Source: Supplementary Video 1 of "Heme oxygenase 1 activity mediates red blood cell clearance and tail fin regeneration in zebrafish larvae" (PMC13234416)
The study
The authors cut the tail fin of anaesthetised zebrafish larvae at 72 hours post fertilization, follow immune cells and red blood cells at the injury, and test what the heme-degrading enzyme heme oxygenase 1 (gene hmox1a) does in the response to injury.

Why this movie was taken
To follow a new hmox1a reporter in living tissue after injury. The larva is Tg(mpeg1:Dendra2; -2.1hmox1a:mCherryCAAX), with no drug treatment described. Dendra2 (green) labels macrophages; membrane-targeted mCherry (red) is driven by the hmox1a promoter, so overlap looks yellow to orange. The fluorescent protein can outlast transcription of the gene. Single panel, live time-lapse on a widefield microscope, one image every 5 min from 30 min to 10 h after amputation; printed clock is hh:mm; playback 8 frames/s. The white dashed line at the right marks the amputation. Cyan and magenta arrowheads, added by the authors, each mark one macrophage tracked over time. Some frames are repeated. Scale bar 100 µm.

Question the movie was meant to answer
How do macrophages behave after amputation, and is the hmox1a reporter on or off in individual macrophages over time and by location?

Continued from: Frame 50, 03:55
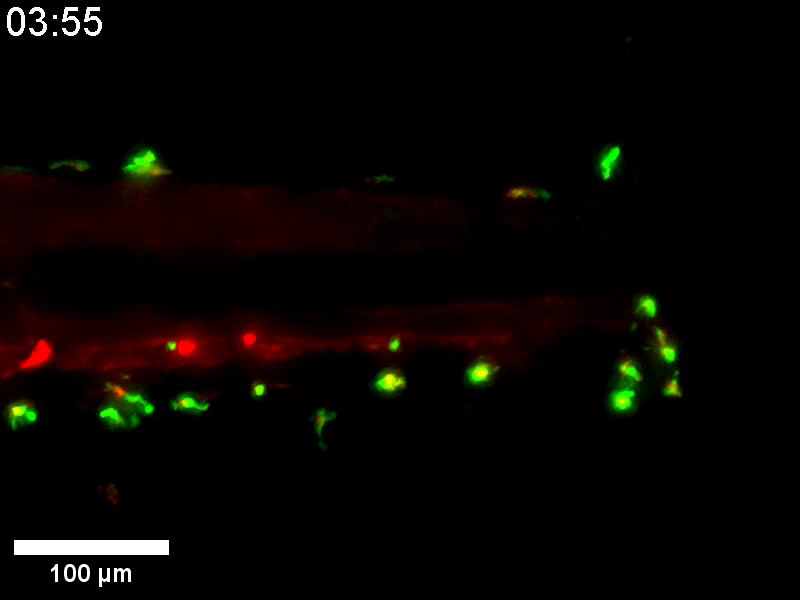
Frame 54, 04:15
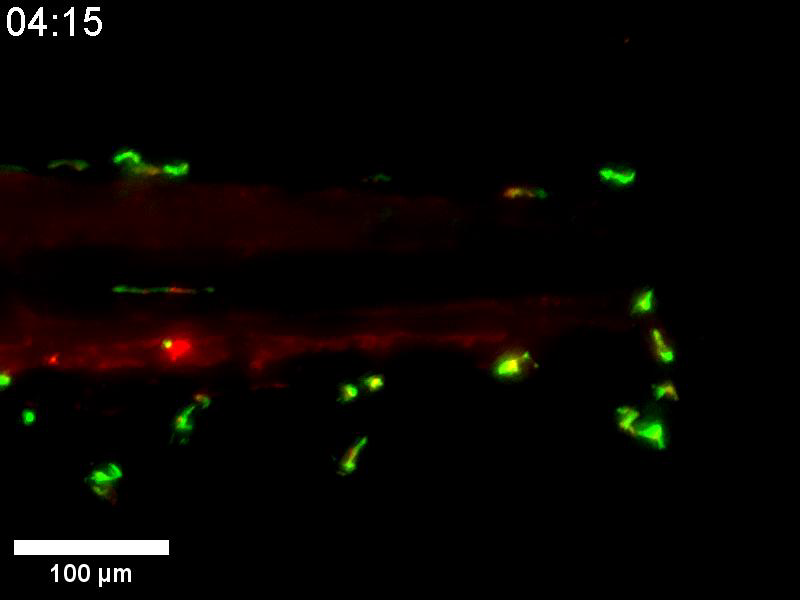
Macrophages at the wound are redistributing ventrally along the margin. The Dendra2-bright cell reverses its trunkward drift and crawls roughly 30 µm. The tracked cell, if correctly followed, shifts a similar distance, overlaps it briefly and separates with some mCherry, while the three stump cells nearly hold position.

Behind them, reporter-positive macrophages diverge. The foremost dual-signal cell beside the vessel gains about 20 µm and extends a process toward the cut, whereas one behind it leaves its partner and crawls about 50 µm ventrally and trunkward, so reporter signal does not predict direction. Another fin-fold macrophage reaches a faint, stationary mCherry patch; this contact should not be scored as induction.

A dual-signal macrophage advances tailward through the mid-trunk at about 6 µm/min, stretched into a thread some 65 µm long, probably squeezing along a narrow tissue plane. Far dorsally, one bright body resolves into two, likelier overlapping cells separating than division.

One compact vessel body I called lodged or sessile vanishes, so it was transient; the other stays.

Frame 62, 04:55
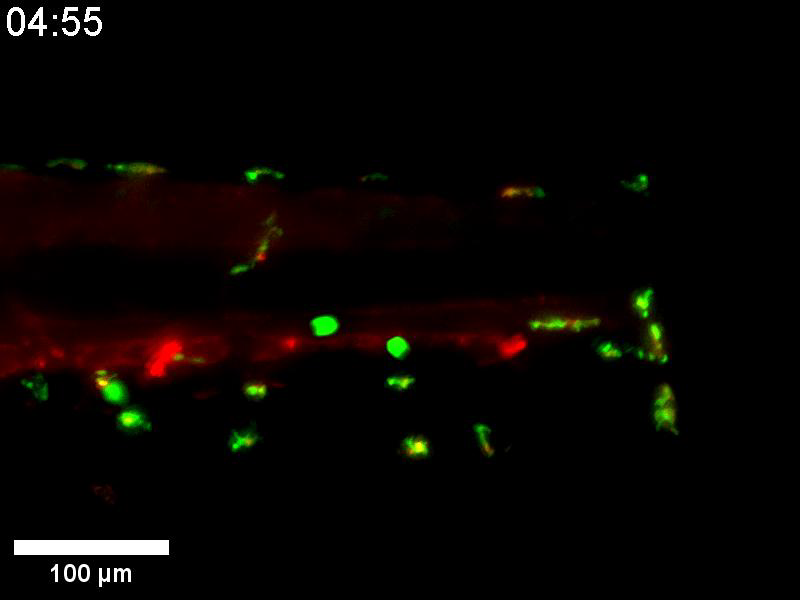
Macrophage supply to the wound has picked up again while cells already there redistribute. Three fin-fold macrophages advance about 80, 40 and 35 µm toward the cut, and cells behind them follow. Several carry mCherry, so hmox1a-reporter-positive cells clearly belong to this renewed wave. Dorsally, one macrophage leaves a stationary dual-signal neighbour and gains about 55 µm, while another first retreats, supporting overlap over division there.

At the margin, the Dendra2-bright cell climbs dorsally, then turns trunkward and rounds up, roughly 60 µm from its start. The probable tracked cell stretches, compacts and meets its mCherry-carrying companion.

The dual-signal macrophage beside the vessel shifts dorsally, pauses, then elongates to about 45 µm within 5 min, probably entering a narrow tissue plane. The mid-trunk thread slows, shortens and re-extends obliquely, perhaps along a muscle-segment boundary.

In the vessel region, mCherry-rich discs come and go, then two smooth Dendra2 discs appear within 5 min. These are probably blood-borne cells; sequential capture of moving cells prevents scoring them as reporter-on or reporter-off.

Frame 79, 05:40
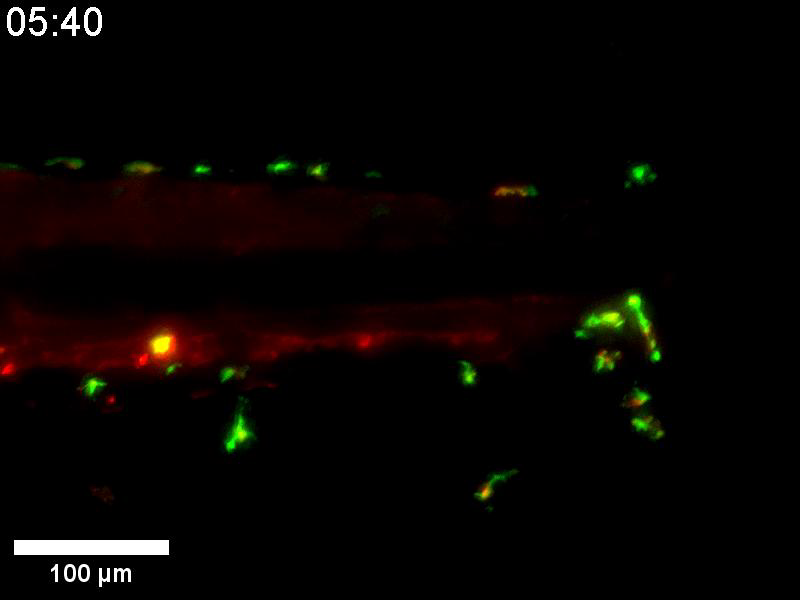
Macrophages are still arriving while those already at the wound hold the margin. The dual-signal cell beside the vessel advances about 25 µm and joins the stump group, keeping its mCherry. A dual-signal fin-fold macrophage probably covers about 90 µm at 2 µm/min to settle just behind the front. The tracked cell, now confirmed by the authors' marker, separates from its companion, stays nearly in place and keeps weak mCherry.

The second tracked macrophage, the mid-trunk thread, bunches up around a dorsal process, moves dorsally and probably emerges on the dorsal edge, so it is not heading straight for the cut. A nearby Dendra2-bright macrophage passes a stationary dual-signal cell, whose temporary brightening was therefore overlap.

In the vessel region, the smooth Dendra2 discs vanish within 10 min, supporting blood-borne cells. A dual-signal macrophage crawls onto a stationary mCherry-rich body, and one compact, bright dual-signal body then occupies the spot. This fits engulfment better than earlier contacts, but overlap or replacement remains possible, and it does not show hmox1a induction.

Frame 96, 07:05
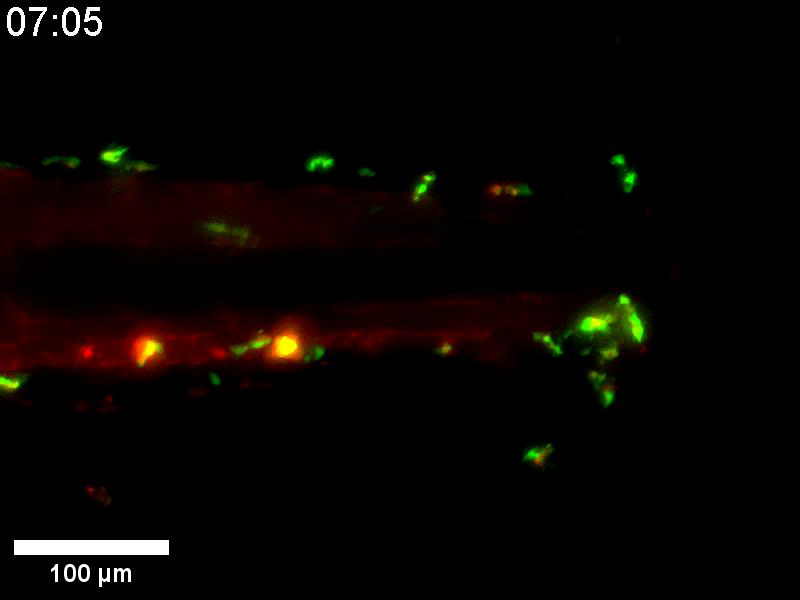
Macrophages are consolidating at the trunk stump as late arrivals join. The tracked cell's former companion withdraws dorsally into the group by about 05:55, whereas the tracked cell stays separate: it holds the ventral margin, then after 06:15 moves about 40 µm dorsally and trunkward to the group's edge. It remains dual-labelled throughout, so hours beside the wound have not switched its reporter off. The packed group carries patchy mCherry in about the same proportion to Dendra2 as at 05:40, showing neither build-up nor shutdown, although crowding hides its individual cells.

Supply is now thinning. One fin-fold macrophage trails a long, thin tail, then keeps crawling toward the cut, while a dual-signal cell stays nearly in place for about 55 min and probably then gains about 35 µm. Dorsally, the dual-signal macrophage that left the trunk probably advances about 65 µm past a fixed dim body and keeps its mCherry. A second, dual-signal body nearby does not crawl or reshape, so it could be a pigment cell as easily as a sessile macrophage.

In the vessel region, the dual-signal body lasts the whole interval and changes shape, arguing against a chance passing overlap. Its signals finally separate partly, so macrophage attachment is as likely as engulfment. A second appears within 15 min between Dendra2 cells: arrival or contact, too fast for induction.

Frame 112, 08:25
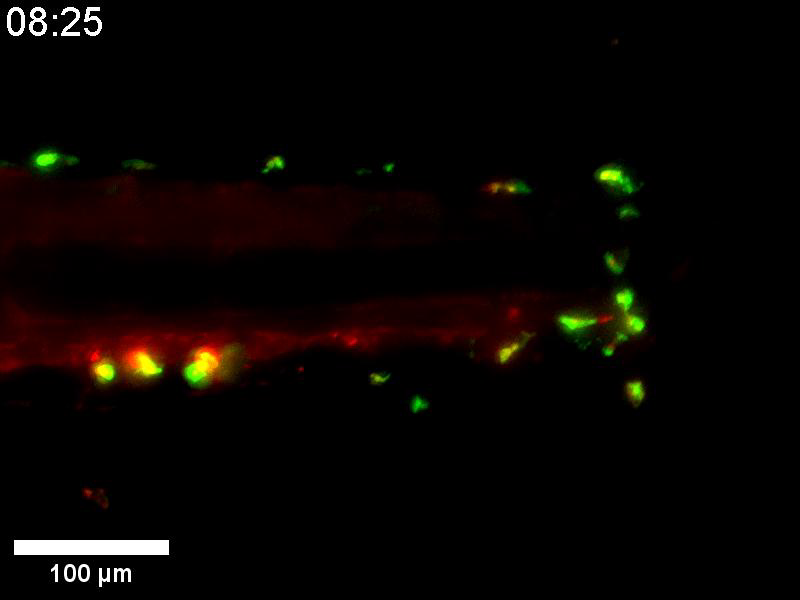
Macrophages at the wound are changing from a tight cluster to a line along the cut. The stump group stays packed for about 40 min, then spreads dorsally along the margin by 08:10, so the consolidation I described was temporary; cells are probably dividing up the surface to be cleared. Their mCherry stays patchy and does not rise clearly relative to Dendra2, so there is no sign of widespread reporter build-up. The tracked cell, still separate ventrally, retracts its processes, stays almost spherical from 08:00 to 08:20 and starts to elongate at 08:25. Compaction explains its brighter dual signal; such prolonged, still rounding may also precede division.

Late recruitment persists dorsally: the dual-signal macrophage from the trunk passes the fixed dual-signal body and covers about 120 µm at 1.5 µm/min, reaching the margin with bright mCherry beside a Dendra2-only cell. Another crosses about 150 µm of mid-trunk at 2.3 µm/min before fading near the fixed body. A reporter-positive fin-fold macrophage instead climbs about 70 µm dorsally and settles beside the trunk.

In the vessel region, the large dual-signal body shifts about 55 µm trunkward, slowly and fairly steadily, favouring a crawling macrophage carrying or containing mCherry-rich material. A third compact dual-signal body forms there where a mostly Dendra2 cell rounds up within 15 min, again too fast for induction.

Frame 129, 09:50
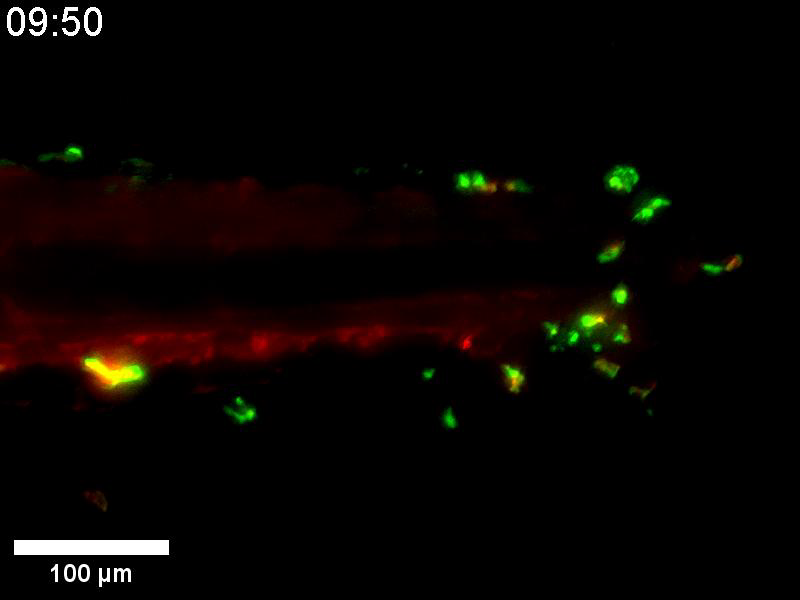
The tracked macrophage probably divides at the wound. Its rounded body lengthens, becomes two-lobed by 08:30 and parts by 08:40–08:45 into two bodies with nearly equal Dendra2, which spread again and lie about 30 µm apart by 09:10. It had been one isolated cell, so division fits better than overlapping cells separating, though no nuclear marker confirms it. Both bodies carry mCherry, more in the dorsal one.

Macrophages pass the trunk stump from about 08:45, and by 09:50 adjoining Dendra2-rich and dual-signal bodies sit about 65 µm beyond it, probably surveying the fin fold. Dorsally, the dual-signal arrival keeps bright mCherry until 09:00 beside its Dendra2-only neighbour, then loses most of it by 09:20 while Dendra2 remains and a nearby dual-signal cell is unchanged. Promoter shutdown alone should not erase a persistent protein this fast; disposal of labelled membrane, a change in depth or cell exchange could.

A dual-signal fin-fold macrophage probably gains about 45 µm between 09:20 and 09:50. In the vessel region, the large dual-signal body parts by 08:45 into a Dendra2 cell and an mCherry-rich one, so attachment or overlap now looks likelier than engulfment there. An mCherry-rich body reaches two dual-signal bodies trunkward by 09:15, and by 09:25 they form one mass; pooled signal explains its brightness without induction.

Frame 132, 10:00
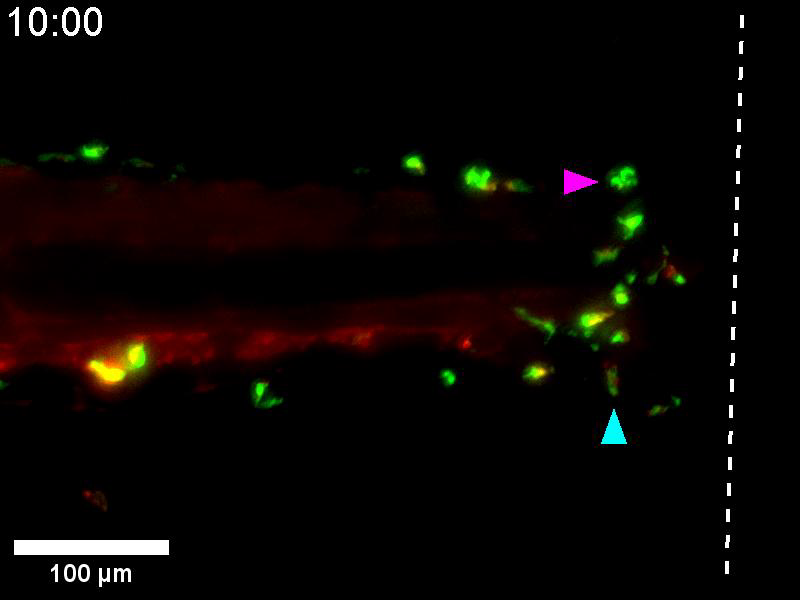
The two tracked macrophages end the movie in different reporter states although both lie at the distal trunk margin. The second tracked cell, marked again dorsally, is the late dual-signal arrival. It stays bright in Dendra2, with mCherry down to about the trace seen in Dendra2-only cells. The low level has lasted some 40 min through shape changes, apart from faint flickers, which makes momentary focus loss unconvincing; but it had overlapped a Dendra2-only macrophage, so cell exchange remains possible and the cause is not visible. The first, ventrally, is the more dorsal of the two bodies left by the probable division. It stretches along the margin and keeps mCherry, so wound residence alone does not set reporter level.

The restored amputation line shows these cells about 75 µm short of it, lining the trunk stump rather than the original cut. The trunk tip itself now lies roughly 30 µm farther trunkward than at the start, so part of the gap is probably tissue shortening or bending, not macrophage retreat. The distal pair had reached the line, then retreats about 35 µm in 10 min, fitting patrol rather than settlement.

Behind them, a dual-signal fin-fold macrophage gains about 15 µm. The vessel mass separates into an mCherry-rich body and a Dendra2-bright cell, supporting clustering over induction.

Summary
Macrophages leave the ventral tail and fin fold, crawl to the injury and patrol there. In other systems they clear debris and dying red cells, and heme oxygenase 1 breaks down the heme they take up. At 00:30 few lie near the injury, and mCherry already varies among cells. Recruitment starts by 01:10, typically at 1.5–2.5 µm/min with pauses; in an earlier study of this Dendra2 line, peripheral macrophages also arrived before those of the hematopoietic tissue [PMC6413720]. The first reach the trunk stump around 02:00–02:25 and form a chain by 03:15. They then exchange places and reverse rather than settle. A second wave, including reporter-positive cells, arrives at about 04:15–05:40, while a dual-signal macrophage threads through the mid-trunk. The stump group is compact at 07:05, spreads along the margin by 08:10, and sends cells beyond the stump from about 08:45. The first tracked macrophage rounds up at 08:00 and probably divides by 08:45. At 10:00 mCherry at the wound is patchy. Neither debris uptake nor heme breakdown is visible. Bright ventral bodies appear and vanish within minutes, too fast for promoter switching.

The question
The movie answers partly. Macrophage behaviour is clear: staggered recruitment, then mobile residence near the wound (02:25, 03:15, 04:55, 10:00). Reporter state differs between individuals. The first tracked cell carries mCherry at 00:30, keeps it through hours at the wound and apparently passes it to both products of its probable division; the marked one is still positive at 10:00, about 125 µm nearer the cut than the cell began. The second shows both signals in mid-trunk, probably along the dorsal edge and at the margin until 09:00, then loses most mCherry by 09:20 and is essentially Dendra2-only at 10:00. It is thus visibly on, then off, but a fall within 20 min is too quick for promoter shutdown alone, and overlap with a Dendra2-only cell leaves exchange possible. Location does not set the state: positive and negative cells share the margin. Among macrophages packed at the wound, mCherry relative to Dendra2 rises slightly as the second wave joins, then stays roughly level from 04:55. I saw no convincing switch-on. Because mCherry persists, the timing of transcription remains unresolved.

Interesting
The first tracked macrophage stays nearly spherical for about 20 min, elongates and separates into two bodies with nearly equal Dendra2 between 08:25 and 08:45. Division near the wound is the best reading, with fairly high confidence; two overlapping cells are the alternative. A nuclear marker would settle it and show whether local division adds to recruitment.

Fixed bodies along the dorsal distal half drift about 20–25 µm trunkward over the movie, whereas those farther forward shift about 5 µm. They barely change shape or signal, so they may be pigment cells rather than macrophages. The injured tail may be contracting, carrying cells passively; bending is an alternative. I am confident of the drift, not of its cause. Tracking a nuclear or muscle marker would measure it and correct macrophage speeds.

Rounded mCherry-rich bodies contact Dendra2 cells in the ventral vessel region, and one apparent engulfment at 05:40 partly separates by 07:05. They could be blood-borne cells held by macrophages, but overlap is possible and confidence is low. Fast confocal imaging with gata1-labelled red cells, vessel and leukocyte markers would identify them and distinguish attachment from uptake.

